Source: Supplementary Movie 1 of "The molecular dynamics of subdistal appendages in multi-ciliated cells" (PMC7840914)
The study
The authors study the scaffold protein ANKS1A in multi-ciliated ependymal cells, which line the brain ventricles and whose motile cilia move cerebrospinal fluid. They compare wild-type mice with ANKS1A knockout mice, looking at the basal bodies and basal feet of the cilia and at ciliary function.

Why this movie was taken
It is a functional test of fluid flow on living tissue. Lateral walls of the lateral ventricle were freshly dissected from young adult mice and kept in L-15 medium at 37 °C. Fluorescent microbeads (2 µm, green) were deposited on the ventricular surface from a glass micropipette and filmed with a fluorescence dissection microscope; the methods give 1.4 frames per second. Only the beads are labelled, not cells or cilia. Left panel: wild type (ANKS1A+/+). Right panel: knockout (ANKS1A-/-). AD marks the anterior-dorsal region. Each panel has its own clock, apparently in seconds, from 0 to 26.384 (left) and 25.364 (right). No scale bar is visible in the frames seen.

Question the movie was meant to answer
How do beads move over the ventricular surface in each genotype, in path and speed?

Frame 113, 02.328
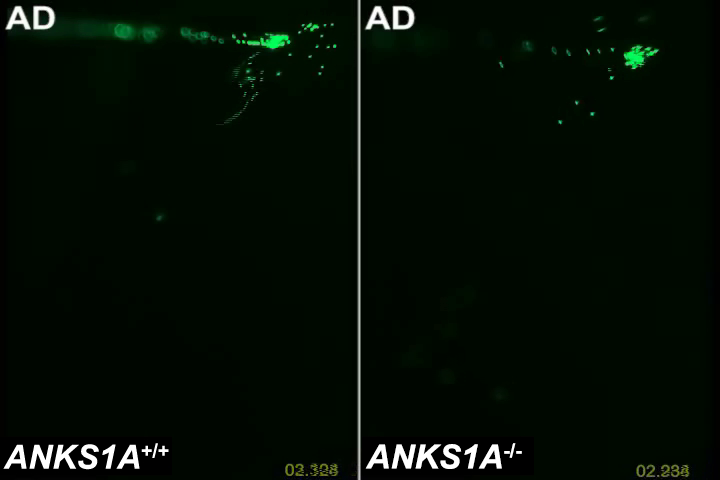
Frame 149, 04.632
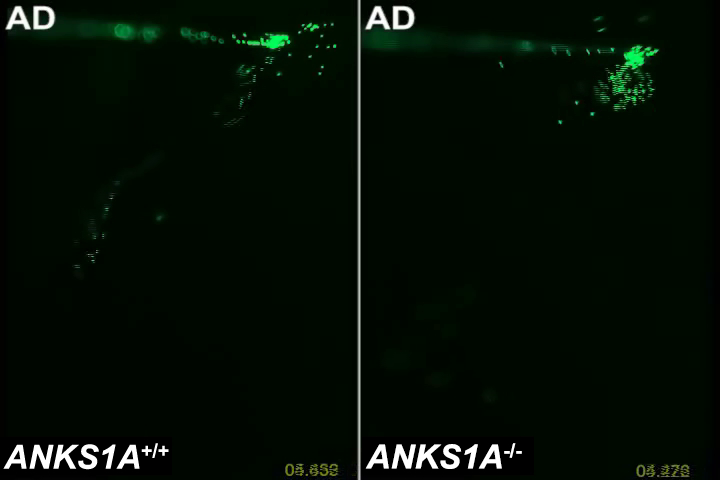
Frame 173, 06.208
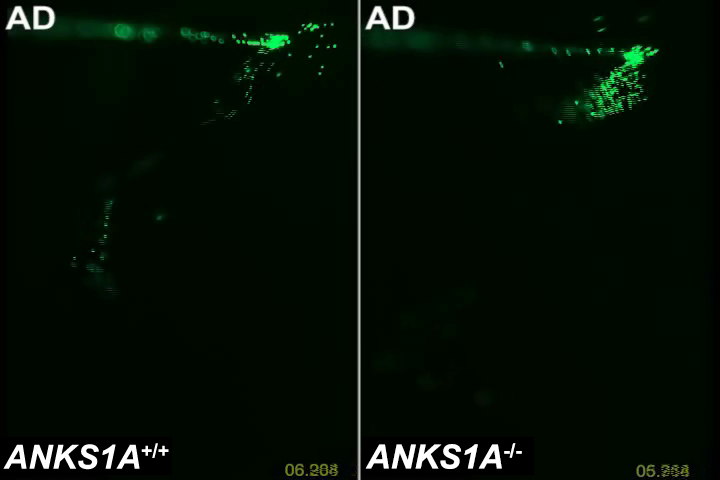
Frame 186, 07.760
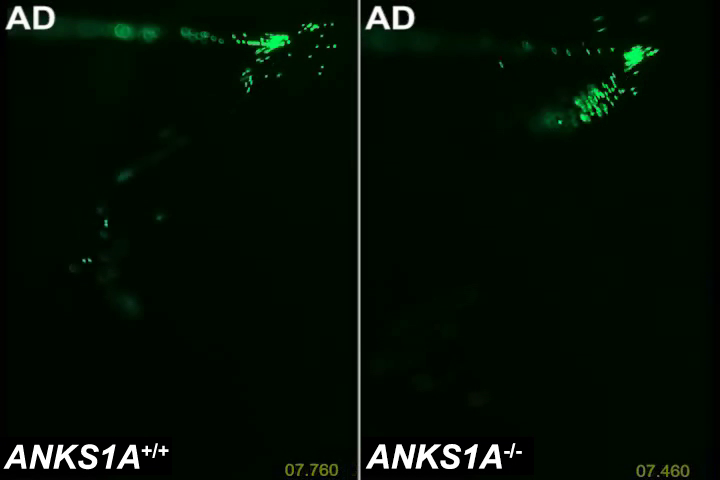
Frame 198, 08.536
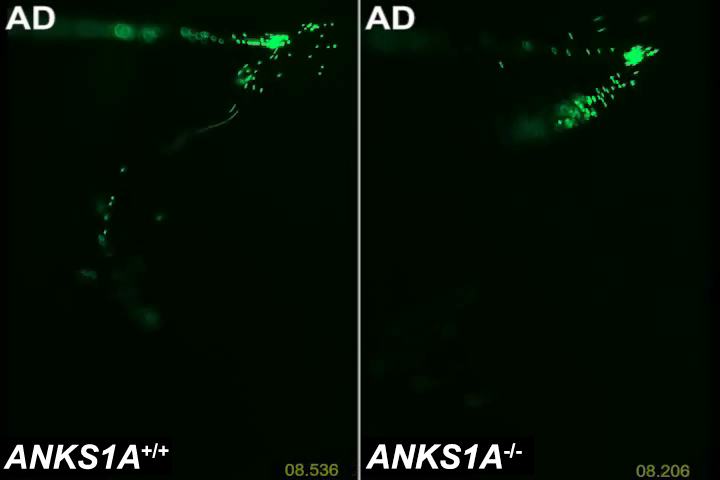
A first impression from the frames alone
One knockout bead travels before the ejection puff, giving a nearly load-free speed for the mutant. Seen: one faint bead appears beside the knockout source in the mixed frame 113 and at 02.984. It lies farther ventral and AD-ward at 03.730, when the large bead cloud is not yet visible, and farther still at 04.476 and 05.222. Read by eye, its steps are similar, about 0.05 field widths per exposure (roughly 0.06-0.07 widths/s). The first step comes before the visible puff, and the step does not jump clearly when the cloud appears. Inference: this lone bead speaks against heavy bead load as the whole cause of slow knockout transport, and against the puff as its only driver. The notes kept both as confounds. A lone early wild-type bead probably covered more than a third of the field in one exposure (01.552-02.328), so the gap is about seven- to eightfold if that match is right. Caveats: the knockout bead is blurred, it sits nearer the source than the wild-type bead, and some pipette outflow may precede visible ejection.

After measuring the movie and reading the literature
Early mutant bead probably rides the pipette's push
One bead does leave ahead of the main cloud on the knockout brain wall, but it appears just as the pipette's bead pile is first disturbed, and three beads tracked farther down the same stretch later all moved more slowly, so it does not give the mutant's own unassisted speed.

What cannot be tested comes first: no recording has the pipette off or withdrawn, so the cause of this bead's speed stays inferred. The count is one bead in one knockout explant.

The bead is real. It follows a smooth line, stepping 15.9, 16.9 and 19.2 px and then somewhat faster, while it dims and widens. The reader's step size, and the absence of a jump at the puff, are right.

It does not come before pipette activity, however. The source pile hardly changes in earlier exposures, then rearranges abruptly in the exposure where the bead appears; pipette glow follows one exposure later, with two more beads at the tip. That the disturbance is outflow is an inference.

Later beads do not share its speed. In an overlapping window, displacement is 14-19 px per exposure during ejection, then 6-10, then 2-4. Automatic tracking accepted three later tracks on that stretch, at 10.6, 6.6 and 3.1 px; all three are slower. The slowest runs 21-24 px lower in the image, but during ejection the two halves of the window moved alike, so lateral position is not the main reason.

Several results count against outflow as the whole story. The 6.6 and 3.1 px tracks overlap in time, so beads differ twofold with the same pipette state. Displacement halves while glow is nearly flat. The correlation with glow (0.91) is matched by that with bead signal (0.90), and time drives both. The bead also gathers pace as it leaves the tip. Height, or surface drag on late beads, therefore remains a serious rival, and I lowered outflow to 60%. Above airway cilia speed does depend on height, but it falls with height (PMC5510807), opposite to this bead.

One part of the reader's argument holds: the lone bead and the dense cloud move at similar speeds, so load does not explain all the slowness in this recording. The other part, a mutant speed free of pipette and load, does not hold. The seven- to eightfold gap relies on an unproven wild-type match; the preceding wild-type step, nearer the source, gives only about 2.5.

The paper reports 225 against 30 um/s, and merged Fig. 3f appears to contain the trail without comment. On a rough scale the bead runs at 73-90 um/s, above the plotted knockout points. Movie 3 shows no forerunner. The useful remainder is a caution: in this recording, bead speed depends strongly on time relative to ejection.

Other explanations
1. Height or bead state without much outflow (about 28%): the early bead lies off the wall in faster flow while late beads drag or partly stick. For: it blurs as its steps rise; simultaneous late beads differ twofold. Against: at 2.984 it is sharp and still takes a 16-px step; in-window cloud beads go as fast.
2. The reader's reading, ciliary transport of an unloaded bead at the mutant's own speed (about 10%). For: no jump at the puff; about the same speed as the cloud. Against: pile disturbed at its first appearance; 3 of 3 later tracks slower.
3. Heavy load as the whole cause of slowness (about 2%). Against: the lone bead and the dense cloud move at similar speed, and motion falls as bead signal falls. This part of the reader's argument holds, for this one recording.
4. Different beads or a compression ghost (below 2%). Against: smooth path, monotonic blur over the first five exposures.

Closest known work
PMC7840914 (source, opened): same recording and genotype slow-down; no analysis of this bead or of speed against ejection time.
PMC5510807 (opened): nearest on method. Micro-bead speed above nasal cilia depends on height, with a parabolic profile. Same: height changes measured speed. Differs: airway cells, no pipette, and speed falls with height there, whereas this bead speeds up as it blurs.
PMC11870595 (opened): beads on mouse lateral ventricle walls show local microflow domains. Same tissue; differs in that beads were added to the chamber, and the mutant is nNOS.
PMC10924229 and PMC10442439: search abstracts only.
Left as new: only that, in this one KO recording, bead displacement fell about five-fold from ejection to the end. No paper on outflow in this assay was found, but the search covers titles and abstracts only.

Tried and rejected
Different beads or ghost: rejected by fits.
Load as the whole brake: not supported.
Lateral position as cause of the early/late contrast: upper and lower half-windows move alike during ejection.
Outflow as the only driver of later differences: not supported, since overlapping tracks differ twofold.
Repeat in Movie 3: not found.
Scale from far landmarks: inconsistent.
A single WT/KO ratio: not meaningful, since WT steps span 44-138 px.
First Movie 3 script failed on memory, redone.

